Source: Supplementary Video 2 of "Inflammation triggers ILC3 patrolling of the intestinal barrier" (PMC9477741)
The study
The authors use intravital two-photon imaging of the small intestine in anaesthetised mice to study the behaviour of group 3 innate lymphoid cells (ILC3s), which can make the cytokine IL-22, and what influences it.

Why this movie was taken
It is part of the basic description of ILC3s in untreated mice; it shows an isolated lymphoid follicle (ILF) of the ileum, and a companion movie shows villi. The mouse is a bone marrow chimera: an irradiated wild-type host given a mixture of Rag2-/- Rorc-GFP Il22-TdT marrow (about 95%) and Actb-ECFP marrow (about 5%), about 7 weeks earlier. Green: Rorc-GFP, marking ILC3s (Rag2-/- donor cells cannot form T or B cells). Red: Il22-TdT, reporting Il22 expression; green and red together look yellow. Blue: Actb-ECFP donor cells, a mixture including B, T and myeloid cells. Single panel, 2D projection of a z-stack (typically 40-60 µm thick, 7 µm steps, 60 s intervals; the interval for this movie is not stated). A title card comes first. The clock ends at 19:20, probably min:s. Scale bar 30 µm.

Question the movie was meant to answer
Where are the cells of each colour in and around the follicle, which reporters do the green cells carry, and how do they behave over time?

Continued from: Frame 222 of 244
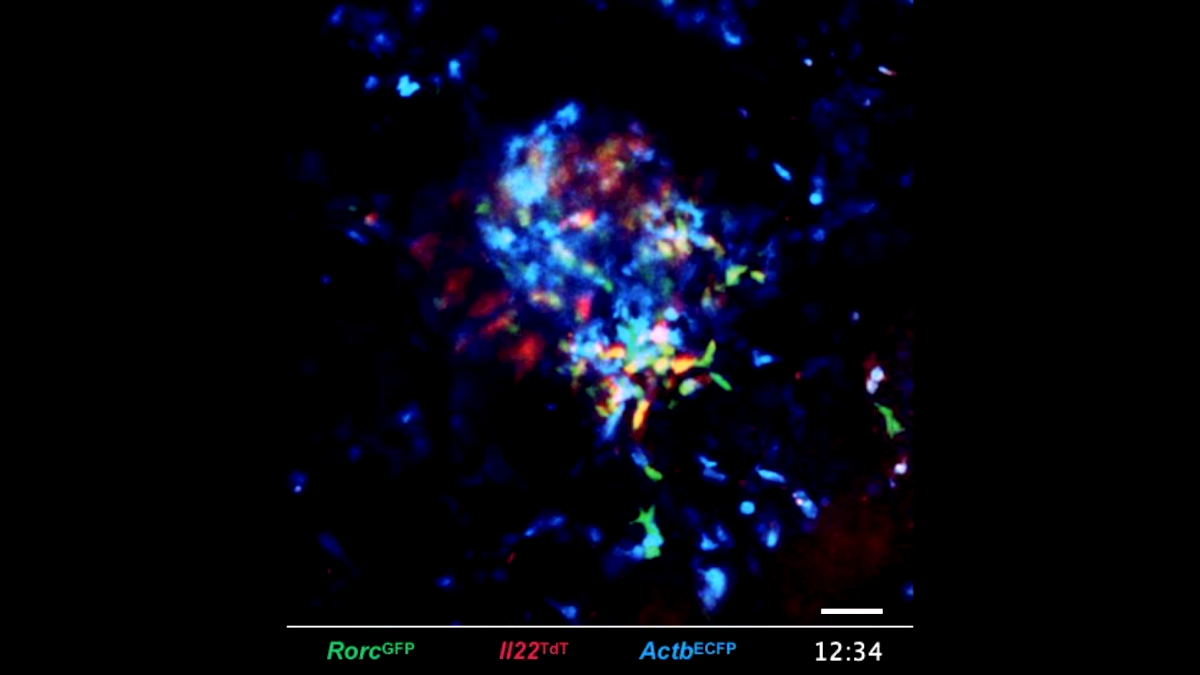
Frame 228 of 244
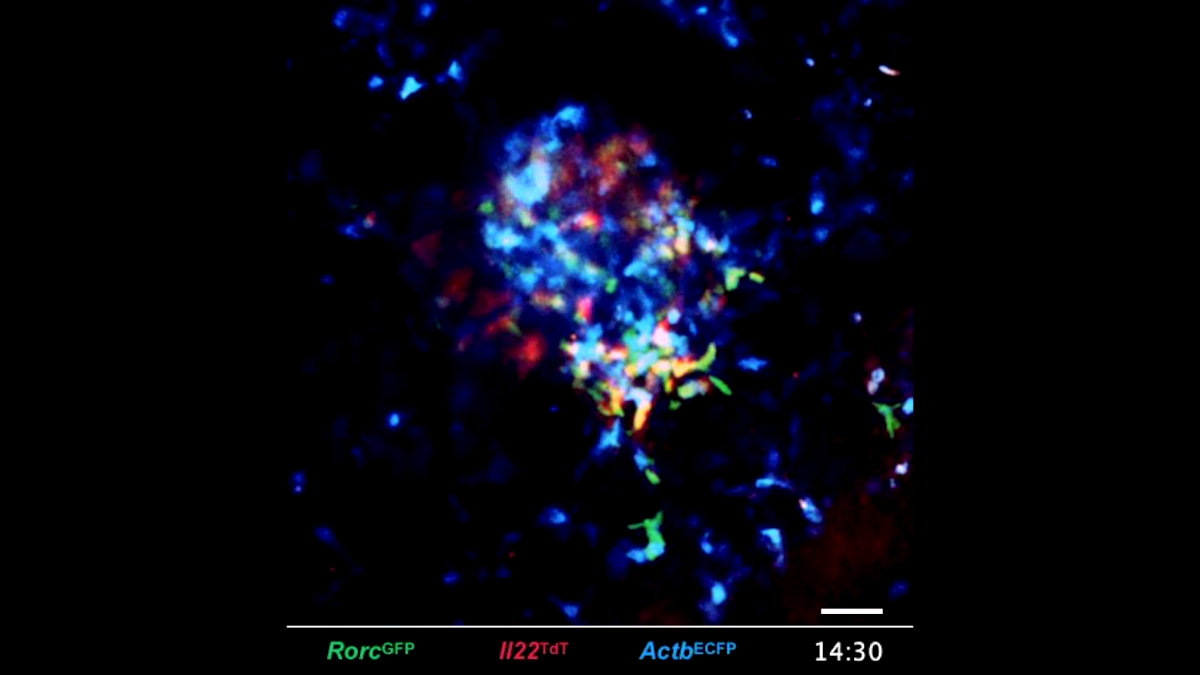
The ILC3's arm changes and its partner's movement coincide too closely here to say which leads. The branched ILC3 still shows only a thread-like side arm in the first minute, while ECFP covers its mid-body. The arm fills out to about 8-9 µm in the second minute, as ECFP slips to the base and side. This is a replay, and the surrounding tissue is settling back after its lurch, so a change in depth may add to the apparent regrowth. Contact-driven withdrawal and spontaneous probing both remain possible.

The spindle-shaped ECFP cell beside the tip ILC3 completes its crawl. It extends outward with its inner end still at the follicle, then pulls that end free in the second minute, leaving a star-shaped body about 6 µm farther out. That suits front protrusion followed by rear release. As it leaves, another ECFP cell slides out of the follicle onto the inner end of the same ILC3.

The distant ILC3 smooths into a spindle, then sprouts arms in the same minute an ECFP cell appears beside it, so any cause remains unresolved. Tip and flank ILC3s hold position, and the TdT distribution is unchanged.

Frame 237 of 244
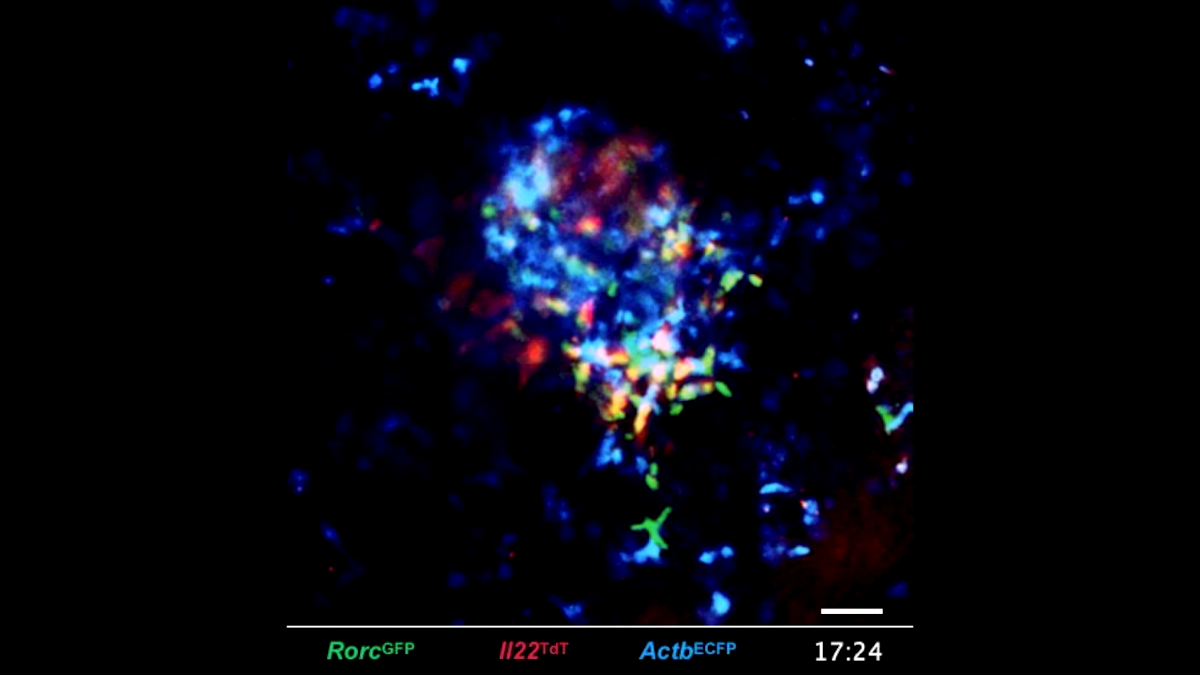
Mobile donor cells again close in on ILC3s that remain in place. This is a replay, so it only refines earlier readings. The ECFP cell approaching the flank slows from about 5 to under 3 µm/min while changing from a spindle to an irregular, branched shape. Crowding, adhesion or a pause for sampling could slow it. Inside the follicle, the ECFP cell on the inner end of the tip ILC3 branches across it in the first two minutes, then stretches away while still touching or overlapping it; the ILC3 does not follow.

The follicle-facing lobe of the small GFP cell begins as a thin sliver beside its ECFP neighbour and becomes clearer as that neighbour shrinks aside. This favours an ILC3 process extending or being uncovered over a second cell arriving.

The branched ILC3 swells before redistributing into slender arms, with ECFP persisting at its base. At the distant ILC3, ECFP overlap begins within the first minute and arm reduction follows, although contact remains unproven. TdT distribution is unchanged.

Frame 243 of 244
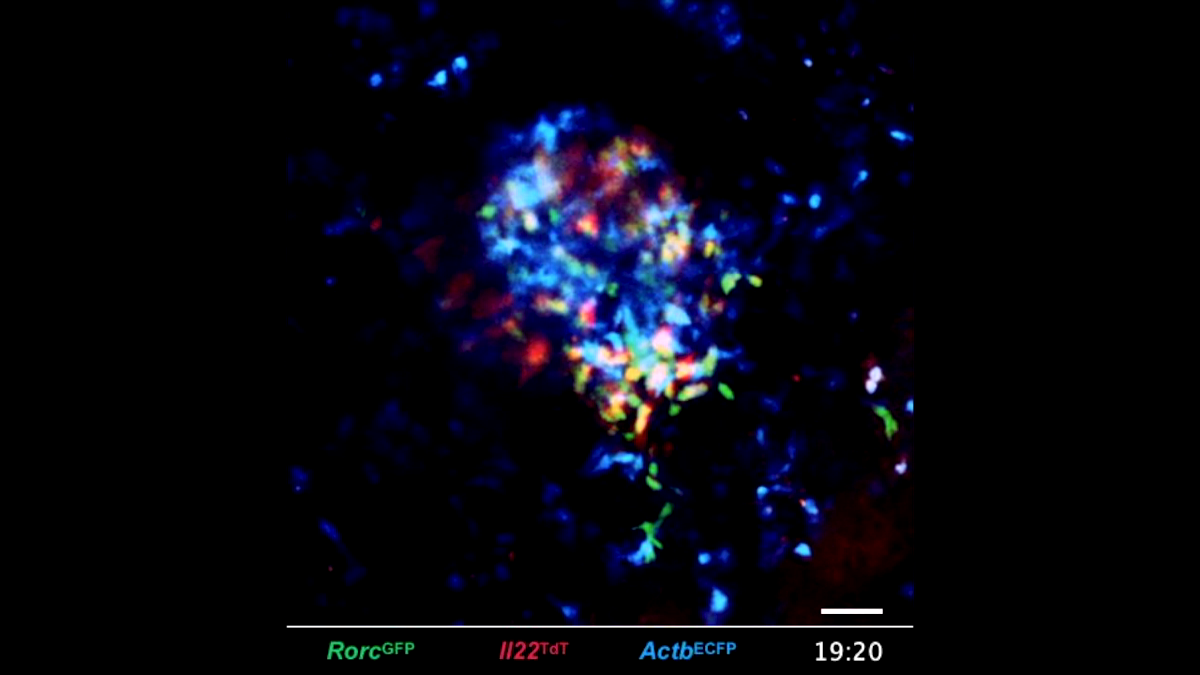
Resident ILC3s keep remodelling locally as their mobile partners move on. This is the replay's final two minutes, so it adds detail, not independent evidence. At the distant ILC3, ECFP slides outward in the first minute as the V fills into a lobed body, which lengthens in place during the second. At the follicle tip, ECFP slips off the ILC3's inner end over the same minutes without displacing it. The branched ILC3 keeps diverging arms through the first minute, then thins its lateral arm to a thread and keeps a slender follicle-facing arm and a short lower process, while ECFP remains at its base. Partner departure and arm withdrawal therefore do not follow one simple rule.

The flank ILC3s also reshape: a GFP bridge briefly joins the pair, then disappears, probably a process touching or overlapping its neighbour. ECFP clears from a nearby GFP/TdT cell, which stays put.

At the opposite end, GFP and TdT spots emerge progressively where GFP spots were seen earlier in the recording, favouring a return into depth over rapid induction. Elsewhere, TdT is stable, consistent with baseline Il22 expression but silent about IL-22 secretion.

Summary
In the isolated lymphoid follicle, ILC3s behave as largely resident cells, while ECFP donor cells, a mix of B, T and myeloid cells, move among them. At 00:00 ILC3s are already interspersed with the ECFP cluster and crowded at the follicle tip and flank, many carrying both Rorc-GFP and Il22-TdT. Over 19:20, the ILC3s that can be followed stay within about 5 µm of their starting positions, about 2 µm of that being tissue drift. Several ECFP cells crawl at about 4-6 µm/min, with single-minute steps up to 13-14 µm, stretching and contracting as amoeboid cells do.

Staying put is not inactivity. The branched ILC3 beyond the follicle tip is overlapped by ECFP around 05:00 and mostly clear by 08:42; its side arm thins to a thread by 11:36, fills out by about 14:30 and thins again at the end. Other ECFP cells pass along the small GFP cell from 05:48 and over the tip ILC3 from about 14:30 to 17:24, and neither ILC3 follows. Adhesion or local chemokines probably retain these cells. At 12:34 the gut wall lurches unevenly, 2 µm at the follicle tip and up to 9 µm beyond the presumed crypt, then settles back, so cell movements there need care. Distinct ECFP bodies outside the follicle fall from about 60 to 35, probably by leaving the imaged volume. The TdT pattern holds, consistent with baseline Il22 expression. The recording then replays, adding no independent evidence.

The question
Partly answered. Location is clear: ECFP cells fill much of the follicle and scatter around it, GFP cells concentrate at the tip and flank, and a few lie outside (frames 121, 148). Many follicle ILC3s carry both reporters, but TdT varies and is low in the branched and distant GFP cells. Overlap in depth, and ECFP cells registering in the GFP signal, prevent a reliable fraction; pale cells outside the follicle, positive in all signals, are probably autofluorescent, as the companion villus movie labels similar cells background. Behaviour is clear for separable cells: comparing frames 121 and 181 shows ILC3s in place and ECFP cells rearranged, with steps in frames 130-175. Densely packed ILC3s were not tracked, and host ILC3s, partly radioresistant in other chimeras [PMC5772175], would be unlabelled. Stable TdT supports Il22 expression without deliberate stimulation, but cannot show continuous transcription or IL-22 secretion, and irradiation may alter the baseline.

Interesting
1. The branched ILC3 extends and retracts arms without moving its body. It may be probing its surroundings. I am fairly sure of the remodelling, unsure of its purpose, and depth shifts exaggerate some changes. In colon tissue explants, ILCs moved little inside cryptopatches but entered and left near the edge, motile cells averaging about 9 µm/min [PMC4733039], so anchoring may depend on place and preparation. Faster, finer-depth imaging with actin or calcium reporters, and local blockade of adhesion or chemokine receptors, would test probing and anchoring.

2. Mobile ECFP cells repeatedly reach individual ILC3s; some leave within minutes, while ECFP persists at the branched cell's base late on. This could be information exchange or simply a shared path. Repeated proximity is likely, contact unproven. Lineage-specific reporters, three-dimensional distance analysis against randomised tracks, and contact labelling would help.

3. TdT appears lower in the GFP cells outside the follicle than in many inside. IL-23 may raise Il22 expression locally, since IL-23-producing dendritic cells were found in isolated follicles and cryptopatches but not in villus or crypt lamina propria [PMC10770806]; or these may be different ILC3 subsets. Confidence is low to moderate, since few cells are involved and TdT-only patches could be autofluorescence. Per-cell quantification in many follicles, Il22 RNA in situ with subset markers, and IL-23 blockade would test it.

